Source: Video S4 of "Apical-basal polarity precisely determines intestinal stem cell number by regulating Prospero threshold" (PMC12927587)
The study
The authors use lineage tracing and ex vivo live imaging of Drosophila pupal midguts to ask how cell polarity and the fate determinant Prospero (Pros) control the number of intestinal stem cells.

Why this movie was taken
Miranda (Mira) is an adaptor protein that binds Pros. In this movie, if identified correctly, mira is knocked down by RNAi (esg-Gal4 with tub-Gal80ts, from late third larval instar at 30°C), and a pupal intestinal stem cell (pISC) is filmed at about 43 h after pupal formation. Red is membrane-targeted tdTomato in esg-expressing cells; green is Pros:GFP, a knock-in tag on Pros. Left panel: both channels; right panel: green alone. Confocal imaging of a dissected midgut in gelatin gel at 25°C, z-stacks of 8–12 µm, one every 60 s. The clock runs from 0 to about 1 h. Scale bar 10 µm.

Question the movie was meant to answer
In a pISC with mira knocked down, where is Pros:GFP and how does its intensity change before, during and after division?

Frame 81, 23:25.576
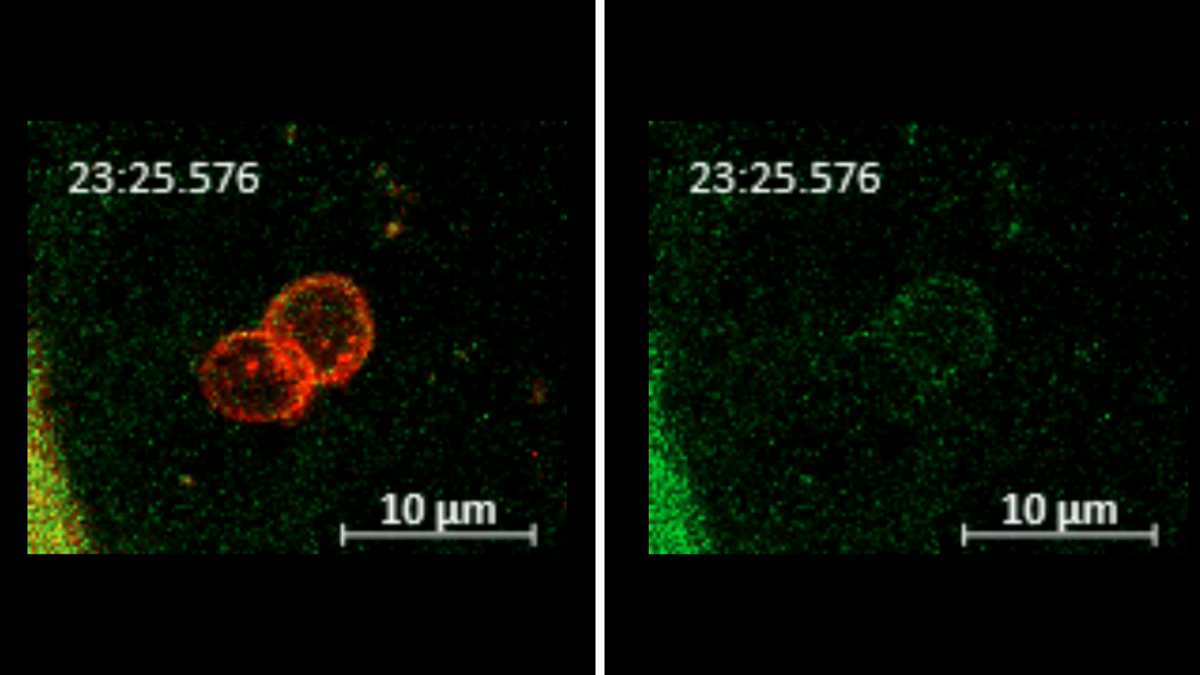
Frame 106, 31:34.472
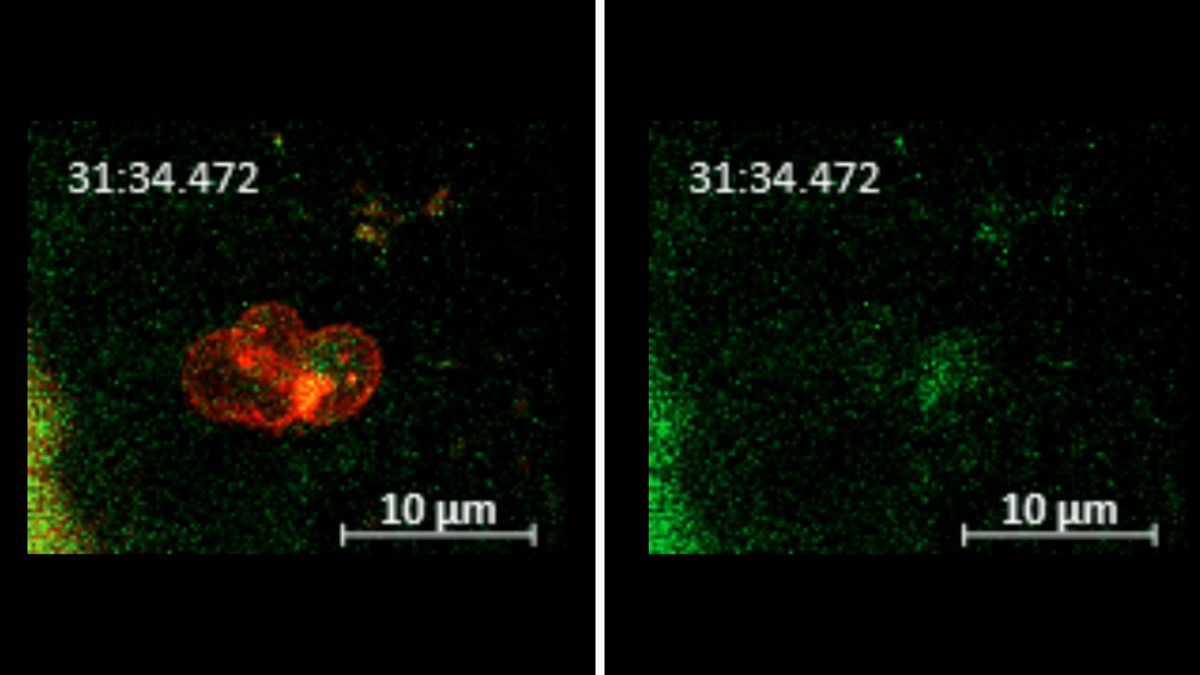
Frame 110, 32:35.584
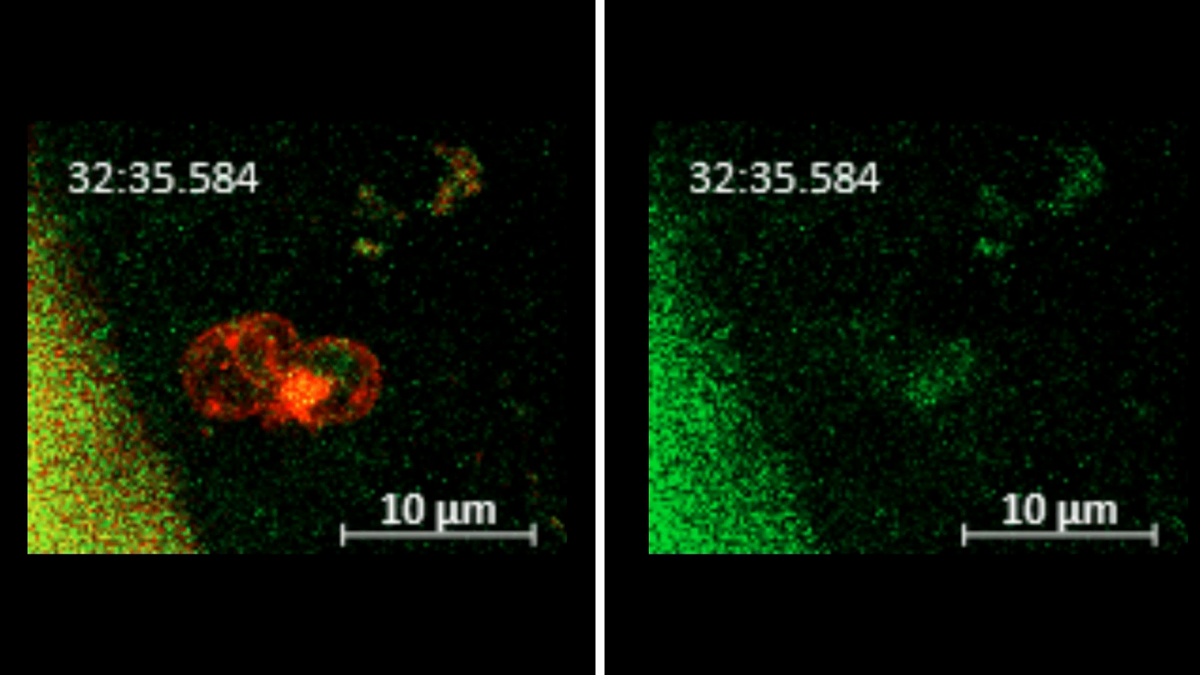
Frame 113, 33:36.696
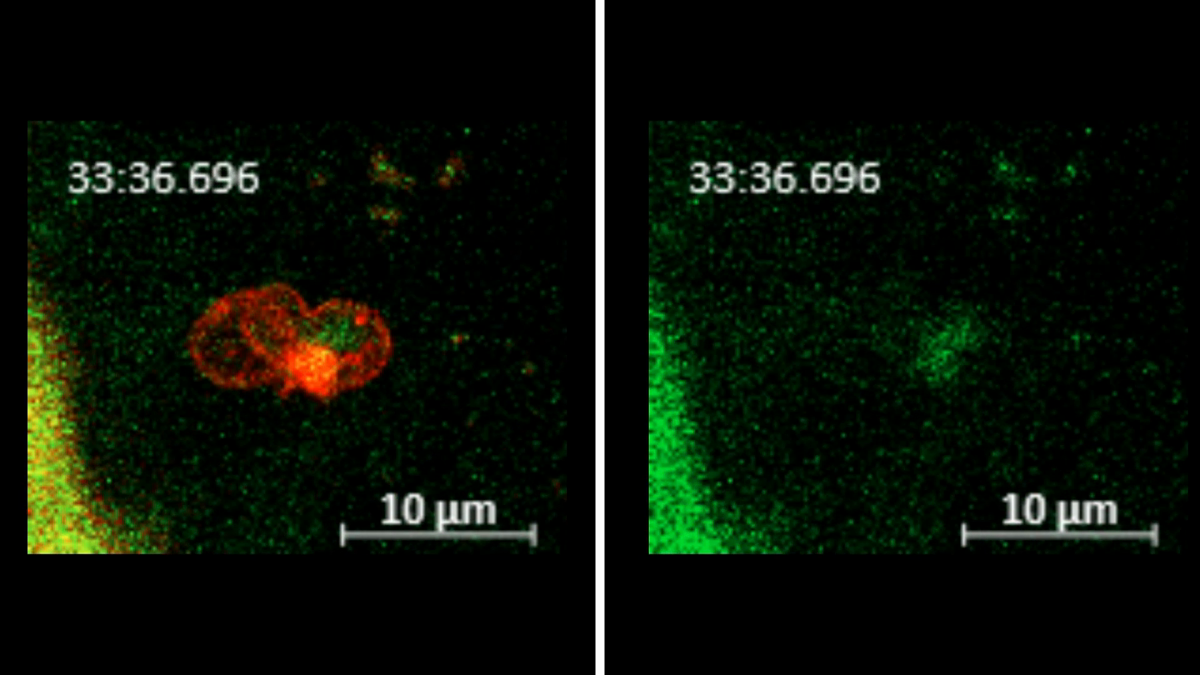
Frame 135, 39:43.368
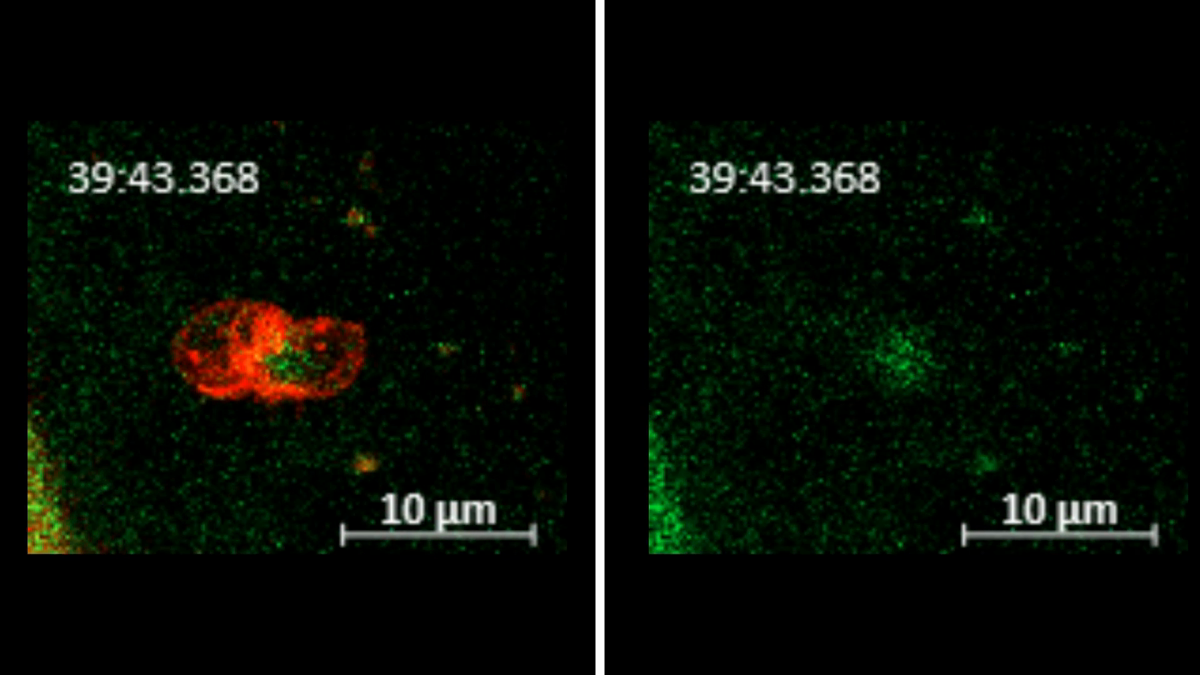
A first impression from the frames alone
Daughters inherit and keep very different Pros although mira is knocked down. Seen: at 21-23 min the interior of the farther daughter holds Pros:GFP above background and its sister's is near background. From 28 min a compact patch sits in the farther daughter at almost every time point, and at 56-60 min, with the cells side by side and both interiors open, only one contains a clear pool. Known: Mira carries Pros to one daughter in neuroblasts, so its loss should make sharing more equal. Inference: residual Mira, a Mira-independent route, or different stability or nuclear retention in the daughters could keep the difference. The genotype is inferred from file order, so a mislabelled control is also possible.

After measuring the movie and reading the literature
Unequal Prospero daughters despite mira knockdown: already reported
In a fly gut stem cell with less of the carrier protein Miranda, one daughter still ends up with clearly more of the fate protein Prospero, which the source paper itself reports and plots from this very movie.

What cannot be tested here comes first: there is no Mira staining of this cell and no raw z-stack, so the cause of the difference stays open.

When a pupal intestinal stem cell divides, Miranda normally carries Prospero to the basal daughter. The first reader noticed that with mira knocked down the daughters still differ. In this single pISC division they do: at 15 of 15 selected time points where I could separate the cells, the daughter farther from the glowing tissue holds more Pros:GFP, and this survives four levels of correction for red leakage. Early interiors read 18-27 grey levels against 11-16; late ones 30-37 above background against 7-11.

Several measurements limit this. Leakage is not trivial: early on, nearly all green in the poorer daughter could be leaked red, so the uncorrected share of 0.75 is not a calibrated ratio. I earlier took the pair's total to equal the mother's; after leakage correction that no longer holds, and Pros may rise after division. In the middle of the movie the cells overlap, and some split values are equal or reversed.

Other movies behave as expected, one division each: control pISC 0.73-0.92 with a basal crescent; a mira-RNAi ISC-like cell 0.69-0.75; a mira-RNAi enteroendocrine mother cell, expected to divide equally, 0.45-0.55.

The bias is seen in all six of the first separated time points. I infer, at about 50%, that leftover Miranda captures some Prospero late, since cortical Prospero needs Miranda in neuroblasts. Against it, fixed mira-RNAi pISCs show diffuse Prospero at metaphase. The authors' explanation, Baz and Notch blocking accumulation in the sister, has genetic support and may act too; a Miranda-independent route is not excluded.

None of this is a new finding. The source paper asks how two fates arise without Mira, says Pros:GFP becomes stronger in one daughter after telophase, prints these very cells in Figure 3J and plots both daughters in Figure 3M. Figure 4H gives fixed means of 18 and 89, n=8. Figure 3J also settles the genotype: this is the mira-RNAi movie, not a mislabelled control.

What remains is timing: the inequality is visible in the first separated frames, which the paper's own heat map already shows. Full z-stacks, a leakage control without GFP, and Mira staining at telophase in null clones would decide between residual Mira, another route and post-division control.

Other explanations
(a) Difference arises mainly after division through Baz-Notch repression of Pros (source model): 30%. For: NRE-lacZ on in ISCP-1 (n=18), Notch RNAi epistatic (Fig S4G-J); leak-corrected total may rise after division. Against: bias already present in 6/6 of the first six separated time points. Both may act. (b) Mira-independent segregation: 15%. For: about 90% of mira-null clones at 50 h are one Pros+ and one Pros- (Fig S3G, n=38 and 32), but induced at 24 h with acknowledged perdurance. Nothing here separates it from residual Mira. (c) Optical artefact as sole cause: under 5%. Late, the far cell has less red (60 v 100 at t56, 56 v 88 at t59) yet more green; EMC control reads 0.5. (d) Mislabelled control: under 2%; Fig. 3J prints these cells as mira RNAi.

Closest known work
Nearest, opened: PMC12927587 (source): same cell, same finding and same puzzle, with fixed-tissue counts. Left as new: only a finer timing reading (bias in the first separated frames). PMC10701448 (opened passages): the group's protocol, asymmetric Pros::GFP pISC division; no mira-knockdown result in passages read. PMC5783611 (opened passages): neuroblasts; cortical Pros depends on Mira, and Mira displaced by aPKC-deltaN returns to the basal cortex at telophase; differs in tissue and Mira is present there. PMC5526833 and PMC6361133 seen only as search abstracts.

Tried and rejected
My earlier statement that total Pros is conserved: withdrawn, it depends on the leakage factor. My earlier '3:1 share': kept only as the uncorrected value. Neighbour glow: on the Pros-poor side, rejected. Leakage as sole cause: far exceeds near at all four factors, 15/15 selected time points. Pre-division crescent: not separable from even distribution; leak-corrected half-shares unstable (t2, t10) and unused. Tracking through t36-52: fails because cells overlap, and some values go the other way. Rim segmentation failed at t0-1 and averaged to NaN. First script ran out of memory.

